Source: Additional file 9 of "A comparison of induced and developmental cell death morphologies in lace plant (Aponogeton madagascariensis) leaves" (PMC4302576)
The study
The authors expose lace plant leaf pieces to heat, salt, acid or base at different strengths, film the living cells, and compare their appearance with the developmental cell death that makes holes in these leaves.

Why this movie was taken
It is the milder of two acid treatments (3 mM HCl; the other is 12 M). It shows epidermal cells of a window-stage leaf, of the type near the veins that does not die during normal hole formation ("NPCD" cells). The piece, about 5 mm², was mounted in the acid solution under a sealed cover slip. Imaging is colour transmitted light with DIC optics, with no added dye or fluorescent marker. Pink is natural anthocyanin pigment in vacuoles of the underlying mesophyll; green to yellow-green colour comes from chlorophyll in chloroplasts. Single panel. Treatments were watched for up to 6 h, or until cell death. The video was standardised to 1 min, about 180× playback (so roughly 3 h); there is no clock or scale bar in the two frames checked.

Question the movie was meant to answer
How do the colour, contents and membranes of these cells behave over time in dilute acid, if they change at all?

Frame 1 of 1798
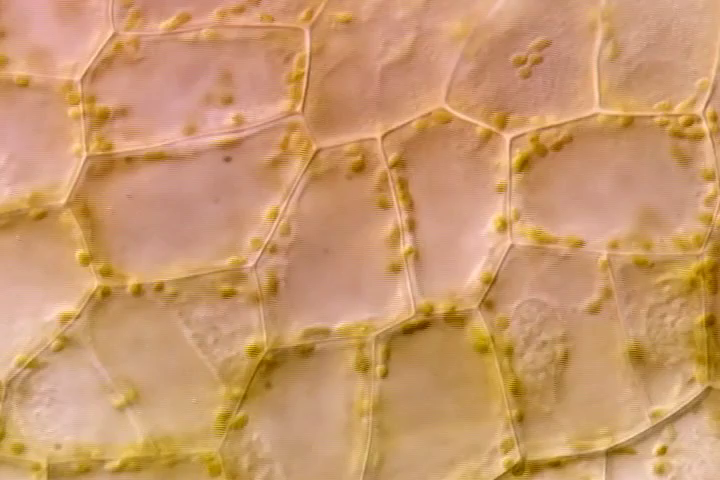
The lace plant epidermis here is a sheet of tightly joined polygonal cells near a vein, a type that survives when neighbouring regions die to make the leaf's holes. In each cell a large, clear vacuole presses a thin layer of cytoplasm against the wall, so most chloroplasts line the cell edges; a few clusters over cell faces probably sit in cytoplasm above or below the vacuole. The diffuse anthocyanin tint comes from mesophyll vacuoles underneath.

Living cells keep the cytosol near neutral by pumping protons outward and into the vacuole, and their intact membranes hold turgor. The 3 mM HCl, about pH 2.5 if unbuffered, steepens the inward proton gradient. It tests whether pumps and buffering can cope. If they fail, acid could convert chlorophyll to duller pheophytin, shift anthocyanin colour, and make the tonoplast and plasma membrane leak or the protoplast pull from its wall.

At this point the cells look structurally intact: chloroplasts are discrete and still pigmented, and no protoplast has clearly retracted. Granular patches in several lower cells could be nuclei, pooled cytoplasm or early disturbance. The acid is already present, so this is not an untreated baseline, and one still frame cannot show whether cytoplasm is streaming.

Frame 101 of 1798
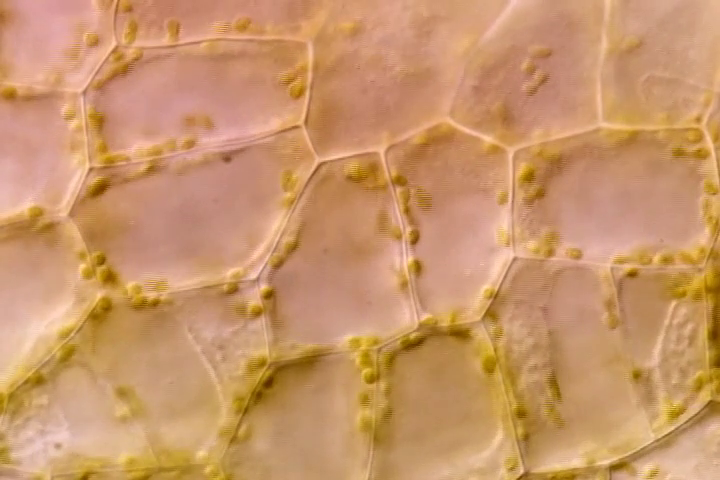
The epidermal cells are still actively moving their cytoplasm, so about ten minutes of dilute acid (estimated from playback speed) has not stopped them. Chloroplasts regroup along the walls of neighbouring cells, at a pace that does not fall over the interval, while the wall network keeps its shape apart from a slight shared drift. In the upper right cell, even the small cluster over the face loosens and rearranges. In other plant cells, myosin motors drive such movement by pulling organelles along actin, which requires ATP. That is probably happening here, and it suggests the cytosol has not acidified badly.

The granular patches in the lower right cells also reshape, one drawing out into a strip along the side wall and the other becoming narrower with a sharper edge. In the authors' strong-acid movie, similar granular bodies bulging into the vacuole are labelled as nuclei, so these probably hold a nucleus wrapped in mobile cytoplasm. Plant nuclei can move and deform, so reshaping does not argue against that.

Chloroplasts remain discrete and pigmented, the anthocyanin tint shows no clear shift, and no protoplast has visibly pulled from its wall, consistent with intact membranes.

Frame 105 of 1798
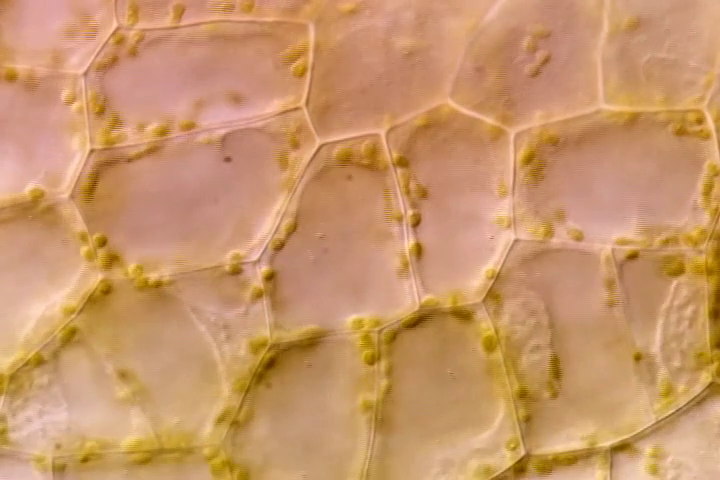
The epidermal cells keep streaming their cytoplasm, and movement is selective within each cell. This interval is only about 25 s of real time, estimated from playback speed. Allowing for a shared shift of the whole sheet, two chloroplasts separate from the clump at the top of the central cell. In the cell beside it, one chloroplast slips back toward the shared wall within the first few seconds, while its neighbours on that wall hardly move. Passive jostling would not readily give such uneven displacements; more likely, some plastids ride active actin-myosin tracks while others lie in stagnant or anchored cortical cytoplasm.

In the lower right, one granular pool goes from a strip to a blunter oval with a sharper edge, and its neighbour also looks better outlined. Streaming could be reshaping the cytoplasm against the tonoplast, though a small focus change may contribute, so I would not call this acid damage.

Pigment colour and protoplast-wall contact show no clear change, so the cells still appear viable.

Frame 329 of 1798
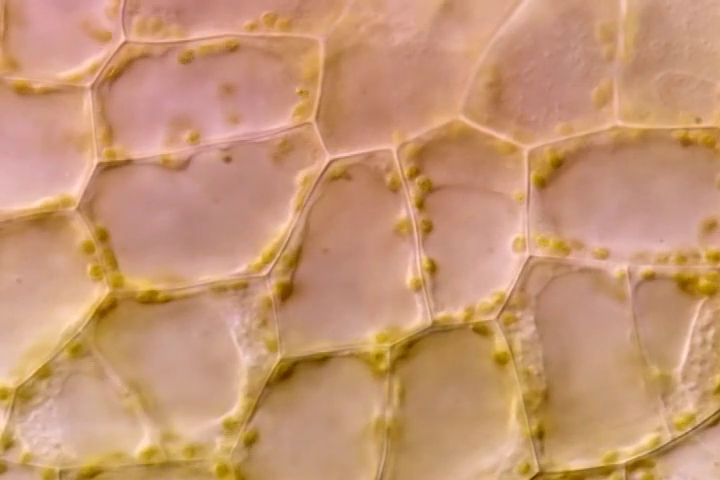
The epidermal cells keep redistributing their cytoplasm over roughly 22 minutes (estimated from playback speed), but they are already slowing down. Organelle speed, with shared drift removed, falls to about half of its starting value by the end. The authors' untreated cells also slow early and then stream on for hours, so this first decline may reflect cutting and mounting as well as acid.

Movement is still active. In the upper right, the chloroplast cluster over a cell face thins out and is gone by the end, while plastids now sit along the side walls. The lower right granular pool quickly flattens against its wall and stays there, and a similar pool thickens beside the central cell.

In the cell just right of the central one, a fine curved line appears across the face late in the interval, shifts and persists, with plastids at its base. It is probably a transvacuolar strand or the edge of a cytoplasmic sheet. Such strands are present in surviving lace plant cells and increase early in developmental death [PMC3118178], so one strand is not diagnostic.

Several vacuoles look rounder at their corners. Chloroplasts lie between that outline and the wall, so it is probably tonoplast, not a retracting plasma membrane. Pigments show no clear shift.

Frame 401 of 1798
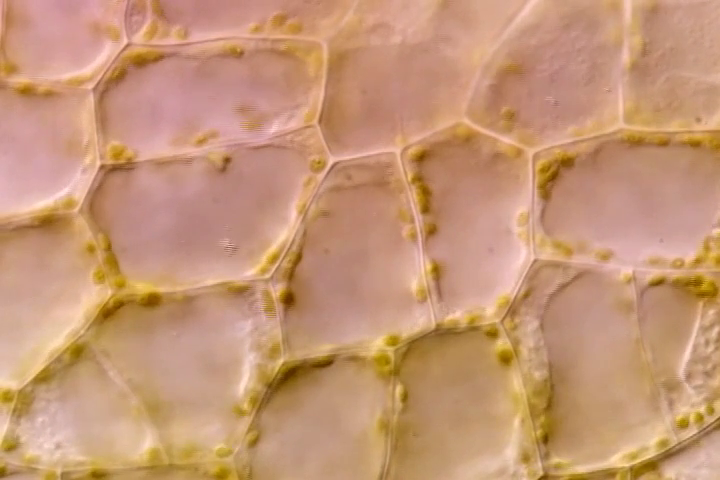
The epidermal cells are still remodelling their cytoplasm through these roughly seven minutes (estimated from playback speed), although organelles now move at well under half of their starting speed. The acid has not halted transport, but the decline continues. In the cell just right of the central one, the curved line fades within the first few minutes and is gone by the end, while its chloroplasts stay lined up along the wall. A reversible strand or cytoplasmic sheet fits this better than permanent membrane damage, though it may also have moved out of focus.

The central cell does something similar at its upper end. An arched edge there flattens late in the interval into a nearly straight band spanning the cell, with granular cytoplasm between it and the end wall. Probably cytoplasm has collected there and pushed the tonoplast inward; plasma membrane retraction is less likely because granular material still fills the gap.

In the upper left, plastids over the cell face give way to ones near the lower wall, and a plastid settles at the corner of the cell below. Pigments and wall contact show no clear change, consistent with viable cells.

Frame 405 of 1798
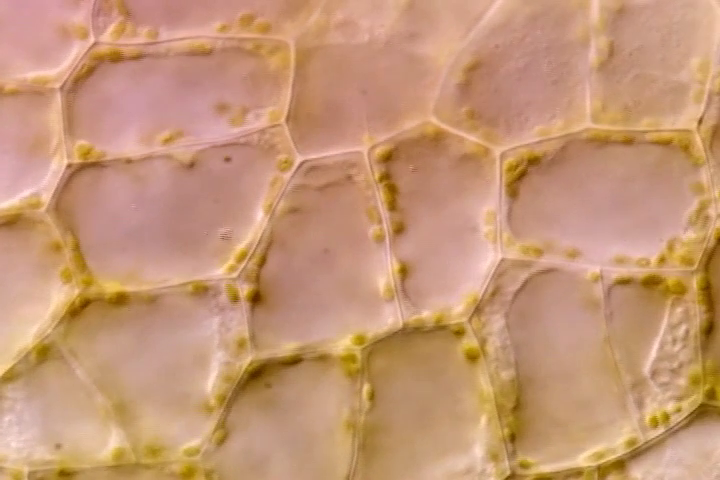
The epidermal cells keep moving individual organelles over these few frames, nominally 25 seconds (estimated from playback speed). The field is re-centred sideways partway, and across that step the cells change two to three times more than in neighbouring intervals, so a short gap or a refocus may be included. Beside the central cell, one chloroplast in the granular strip travels a short way up the shared wall toward the corner, whereas the plastid further down that strip hardly moves. In the upper left, blurred plastids over the cell face resolve into two separate ones, through movement or a slight focus change. Such selective movement still points to local actin-myosin transport with ATP available, though how fast cannot be judged here.

At the upper end of the central cell, the nearly straight band becomes wavy while granular material remains behind it. A flexible tonoplast deformed by moving cytoplasm would explain this; rigid, fixed protoplasm would not.

More of the lower right granular body comes into view. Its coarse globules could be organelles or small vesicles around a nucleus, so early acid stress is not excluded. Pigments and wall contact show no clear change.

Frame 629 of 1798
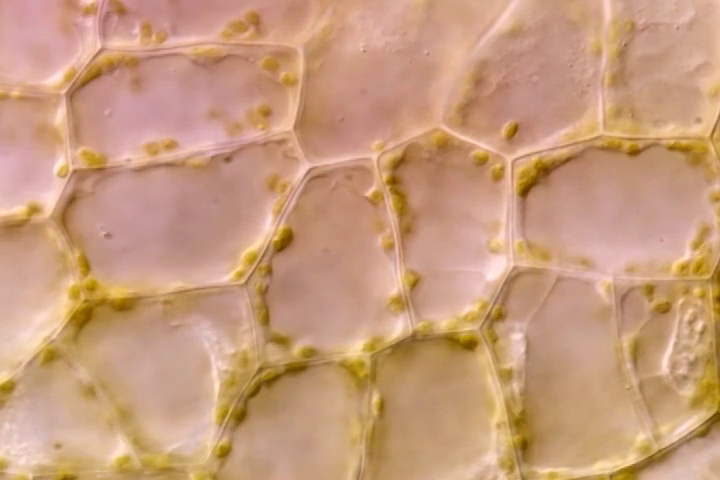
Several epidermal cells reorganise their cytoplasm into strands crossing the vacuole while transport slows markedly over these roughly 22 minutes (estimated from playback speed). Organelle speed falls about threefold, to around an eighth of its starting value. The authors' untreated cells slow early too but then settle at about 60% of their starting speed, so a fall this deep probably reflects the acid.

In the lower right cell, the granular pool rounds into a sharply outlined oval. By mid-interval, plastid-bearing cytoplasm bridges the vacuole toward the oval's upper end, and a second strand tethers its lower end. The upper bridge then thins and shifts, leaving two chloroplasts near its top. The oval probably contains the nucleus, which plant cells often suspend on such actin-supported strands; its coarse globules could be vesicles or other organelles around it.

In the neighbouring cell, the upper part of the granular pool clears to leave a fine strand. Another forms in the cell right of the central one and persists, so these structures are renewable. Granular material at the central cell's upper end largely disperses, further weakening plasma membrane retraction. More strands could be early stress, but ongoing remodelling and little-changed pigments favour living cells.

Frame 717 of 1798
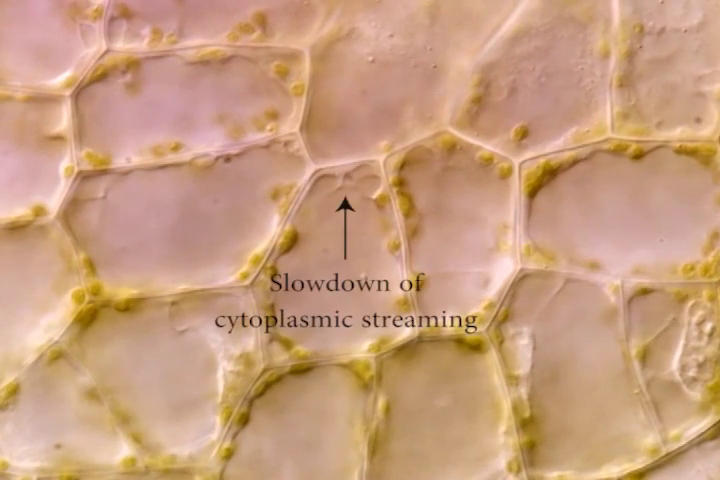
The epidermal cells now carry the authors' label for a slowdown of cytoplasmic streaming, and the label marks a late point in a long decline. Over roughly nine minutes (estimated from playback speed), organelle speed falls by about another third, to less than a tenth of its starting value. Most chloroplasts along the central cell and its right-hand neighbour hold their places once shared drift is discounted, whereas earlier some moved within seconds.

Movement has not stopped. At the central cell's upper end, thin cytoplasm gradually reshapes from a shallow arch into scalloped strands that meet near the end wall, probably with tonoplast draped between them. In the lower right, the globular oval stays sharply outlined and tethered while plastids and strands beside it shift.

Proton entry may be acidifying the cytosol or draining ATP into pumping, leaving less for myosin; in other plant cells, raised calcium also slows streaming. None of these is measured here, but a gradual loss fits a slow build-up better than a sudden switch. Pigments and protoplast-wall contact show no clear change, suggesting impairment rather than death.

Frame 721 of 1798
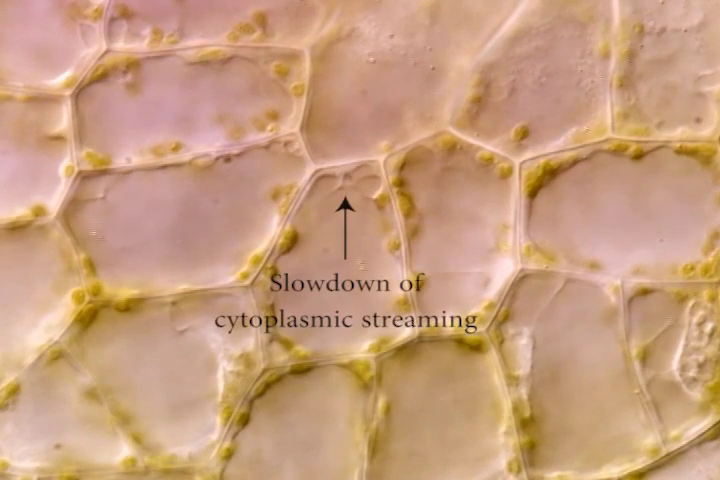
The epidermal cells show no clear change over these roughly 25 seconds (estimated from playback speed). Chloroplasts along the central cell and its neighbours keep their places, the scalloped strands at the central cell's upper end hold their shape, and the granular pool in the cell to its lower left and the tethered oval in the lower right stay put. Earlier intervals this short caught individual plastids moving, so this stillness fits the slowdown the authors label. The image is live, not held for the label: small changes continue at the same low rate just before and just after the label appears. The cells are simply moving their contents too slowly to show in half a minute.

Reduced actin-myosin transport is the likely reason, but acidification, ATP shortage and raised calcium cannot be told apart here. The cells still keep discrete, pigmented chloroplasts, an unchanged anthocyanin tint and no visible protoplast retraction, so nothing points to membrane failure or death.

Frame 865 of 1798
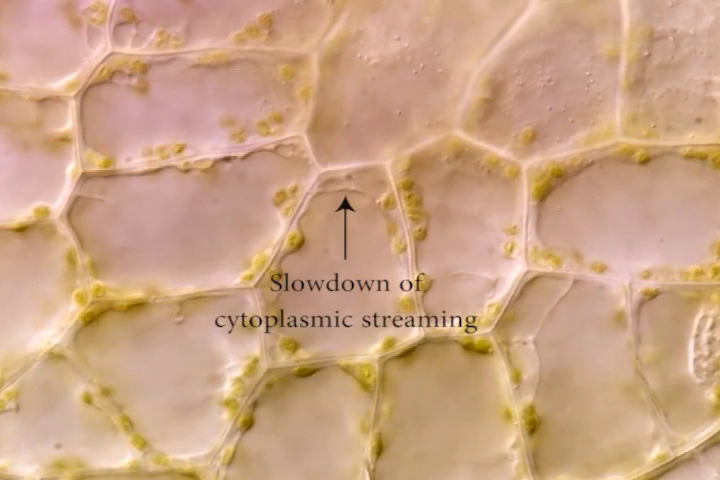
The epidermal cells are still remodelling their cytoplasm over these roughly 14 minutes (estimated from playback speed), so streaming has slowed but not stopped; what movement remains keeps falling. At the central cell's upper end, the scalloped strands flatten early into a low, slightly wavy band, probably as cytoplasm redistributes and tension in the tonoplast and its strands changes. In the cell below and to the right, the granular pool beside the wall gradually clears, leaving a fine strand joined to the wall by a side branch.

At the corner above the rectangular cell in the upper left, small clear vesicles swell into rounded, sharply bounded ones. They could be new vesicles, small vacuoles or pockets of tonoplast, and they suggest that membranes are being reorganised under stress.

Most chloroplasts stay in their groups along the walls, consistent with weakened long-range actin-myosin transport while slower remodelling continues. Some plastids now look rounder, with internal spots; these could be starch grains or early swelling, but a focus change may simply reveal them. The anthocyanin tint pales slightly, though the field also lightens a little, and protoplast-wall contact shows no clear change, so the membranes probably still hold.

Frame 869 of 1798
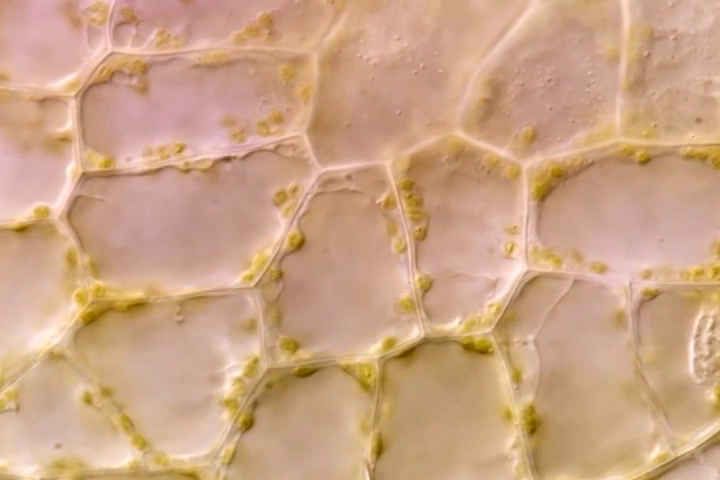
The epidermal cells show no clear change over these roughly 25 seconds (estimated from playback speed); only the authors' label disappears. Chloroplasts in the central cell and its neighbours keep their places, and the low band at the central cell's upper end, the side-branched strand and the tethered oval also hold their shapes. That fits slowed actin-myosin transport, but so short an interval cannot show that streaming has stopped, since the previous one still contained slow remodelling.

With the label gone, the central cell's vacuole looks clear and free of crossing strands in this focal plane. Its boundary, probably the tonoplast, bulges smoothly over individual chloroplasts and a small pocket of cytoplasm along the left wall. Such a continuous outline suggests the vacuole remains closed, and there is no visible sign that the protoplast has pulled away. Pigments do not change within the interval, so impaired but living cells remain the best reading.

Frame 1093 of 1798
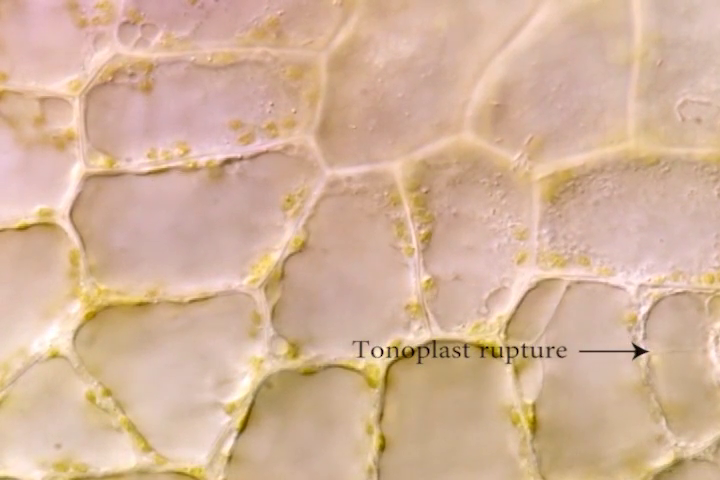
Epidermal cells are now reorganising and probably losing internal compartmentation over roughly 22 minutes (estimated from playback speed). The authors label tonoplast rupture about halfway. Before that label, fine granules appear in the cell right of the central one and at the margin of the large cell beyond it; they then spread inward until they scatter across much of its face. A failed tonoplast would let cytoplasmic particles mix into vacuolar space, but granules in a thin cytoplasmic layer coming into focus could look similar.

Membrane-bound shapes also multiply. Clear round vesicles form at the lower corners of the central cell and its right-hand neighbour. The arrowed cell keeps a smooth outline that rounds away from its corner while granular material gathers outside it, and cells along the lower row round off in the same way. Whether that outline is tonoplast or retracting plasma membrane is unclear. The arch at the central cell's upper end fades, but the walls there blur too, so defocus explains it.

The anthocyanin tint pales across the whole field, by roughly a quarter, which slow pigment leakage would explain although overall brightening contributes. Chloroplasts also look paler and less crisp. Cells that were impaired now probably have failing membranes.

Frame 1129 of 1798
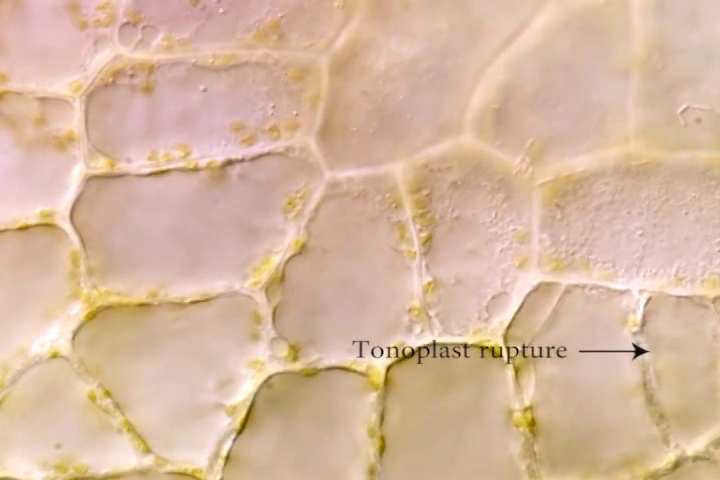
The arrowed cell now appears to lose its vacuolar boundary over these roughly four minutes (estimated from playback speed), matching the authors' tonoplast rupture label. Its oval at the far edge disappears early, the rounded outline weakens in the later part of the interval, and by the end the clear space reaches into the corner it had rounded away from. That favours tonoplast over plasma membrane for the rounded outline, since a retracting plasma membrane would more likely leave a persistent gap. A vacuole that was still closed and pressed back into the corner would look similar, so the rupture itself rests partly on the authors' label. Loss of the membrane would let sap and peripheral cytoplasm mix.

In the large cell above, granules spread from the margins until they cover almost the whole face. Diffusion or local flow after compartment loss would explain this gradual mixing without active streaming, though some blurring of its chloroplasts suggests a slight focus change.

Failure remains staggered: the neighbour on the arrow's tail side keeps its oblique strand, and the cells lower down keep smooth outlines.

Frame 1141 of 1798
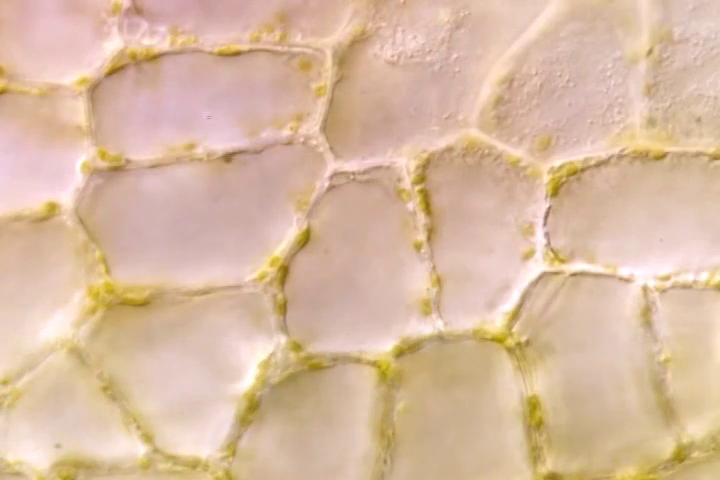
The epidermal cells probably did not change much here; the focal plane did. Within roughly half a minute (estimated from playback speed), granules vanish from the large ruptured cell, appear over the cells above it, and chloroplasts sharpen across the tissue, after which everything holds still. Membrane failure or repair would not be so synchronous.

The new plane is still informative. The large cell's granules are absent from its interior at this depth, so they probably lie in a thin layer near one face, perhaps remnants of cortical cytoplasm, rather than filling the vacuolar space. I therefore overstated the mixing: part of the granules' apparent spread and the chloroplast paling may have been focus, and they are weaker evidence for rupture than I suggested.

Chloroplasts here remain discrete and well pigmented along the walls, so bulk conversion to pheophytin is not evident. The central cell keeps a smooth inner outline bulging over them, with a meshed arch again visible at its upper end, so its tonoplast may still be intact. The authors' rupture label ends; this plane cannot confirm or exclude rupture in the arrowed cell.

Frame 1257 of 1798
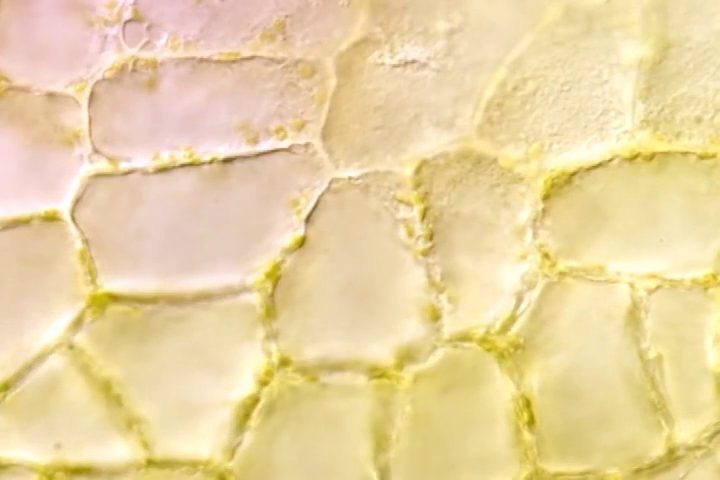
The mesophyll beneath this epidermis is losing its anthocyanin colour as a front, over roughly 12 minutes (estimated from playback speed). The right and lower right yellow within the first five minutes or so, the area under the central cell follows about six minutes later, and tint still remains at the upper left. A camera colour shift would not readily travel like this. Mesophyll tonoplasts probably fail in sequence, letting pigment leak out and dilute, or mix with less acidic cytoplasm where anthocyanin turns colourless; acid alone should redden it, and the authors' strong-acid movie keeps its pink at cell death. The yellow-green left behind is probably unmasked chlorophyll, perhaps partly pheophytin.

Epidermal cells collapse in step with the front. About halfway, just as the right side yellows, the oblique strands in the cell on the arrow's tail side disappear and linings along the large cell's walls reorganise. Then the boundary of the cell right of the central one becomes ragged, and when the tint reaches the central cell the chloroplasts along its right wall become disordered within about two minutes. Each cell's change is quicker than the front's passage, so sudden membrane collapse is likely, although focus also shifts. Whether protoplasts retract remains uncertain.

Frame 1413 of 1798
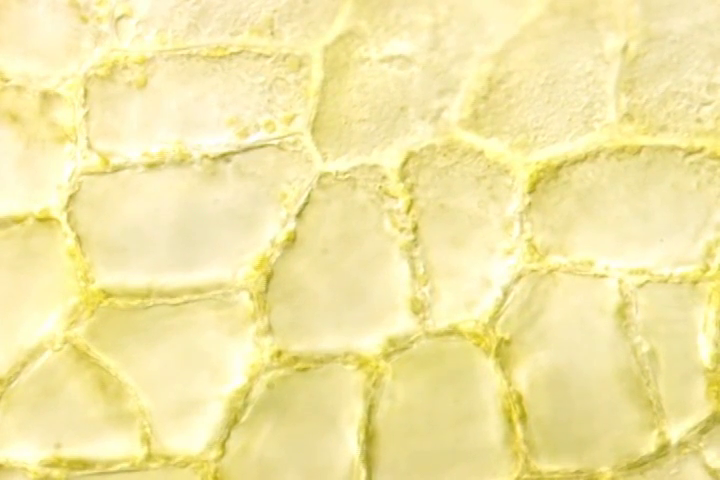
The mesophyll finishes losing its anthocyanin colour over roughly 16 minutes (estimated from playback speed). The last tinted region, at the upper left, fades during the first half, completing the front that entered from the right and lower right. Membrane failure there, with pigment diluted or moved to a less acidic pH, remains the likely cause. The walls also turn yellow, so leaked pigment may be staining them, though a camera colour shift and near-saturated brightness could add to this.

The epidermal cell to the upper left of the central one and the rectangular cell above it collapse last, a few minutes after the tint beneath them has mostly gone. Around the middle of the interval, their smooth margins become beaded with plastid material within about two minutes. A band also lies between the lower inner edge of the first cell and its wall. That could be protoplast retraction, but nearby walls sharpen too, so a tilted wall coming into focus is equally plausible.

In the second half, plastids and granules largely hold their places apart from shared drift, consistent with transport having ceased and these cells being dead or nearly so.

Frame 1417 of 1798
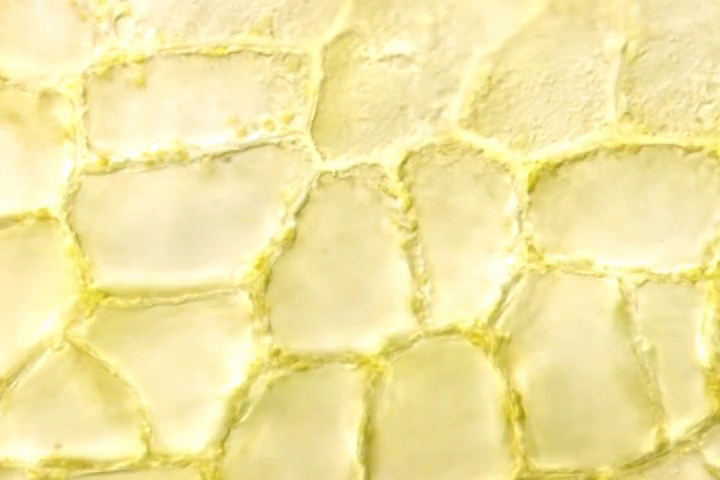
The epidermal cells show no clear change over these roughly 25 seconds (estimated from playback speed), and that stillness fits dead or nearly dead cells. Early in the treatment, individual chloroplasts moved visibly within intervals this short. Now the plastid material along the central cell's right wall, the beaded margin of the cell to its upper left and the granules over the upper cells all keep their places; a slight shared step with softer focus does not alter them. Actin-myosin transport has probably stopped, as expected once ATP supply and membrane compartments fail. So short an interval cannot prove that motility is gone for good.

The band inside the lower wall of the upper-left cell neither widens nor closes, so protoplast retraction there stays unresolved. The mesophyll shows no return of anthocyanin tint, consistent with lasting loss of its vacuolar pigment.

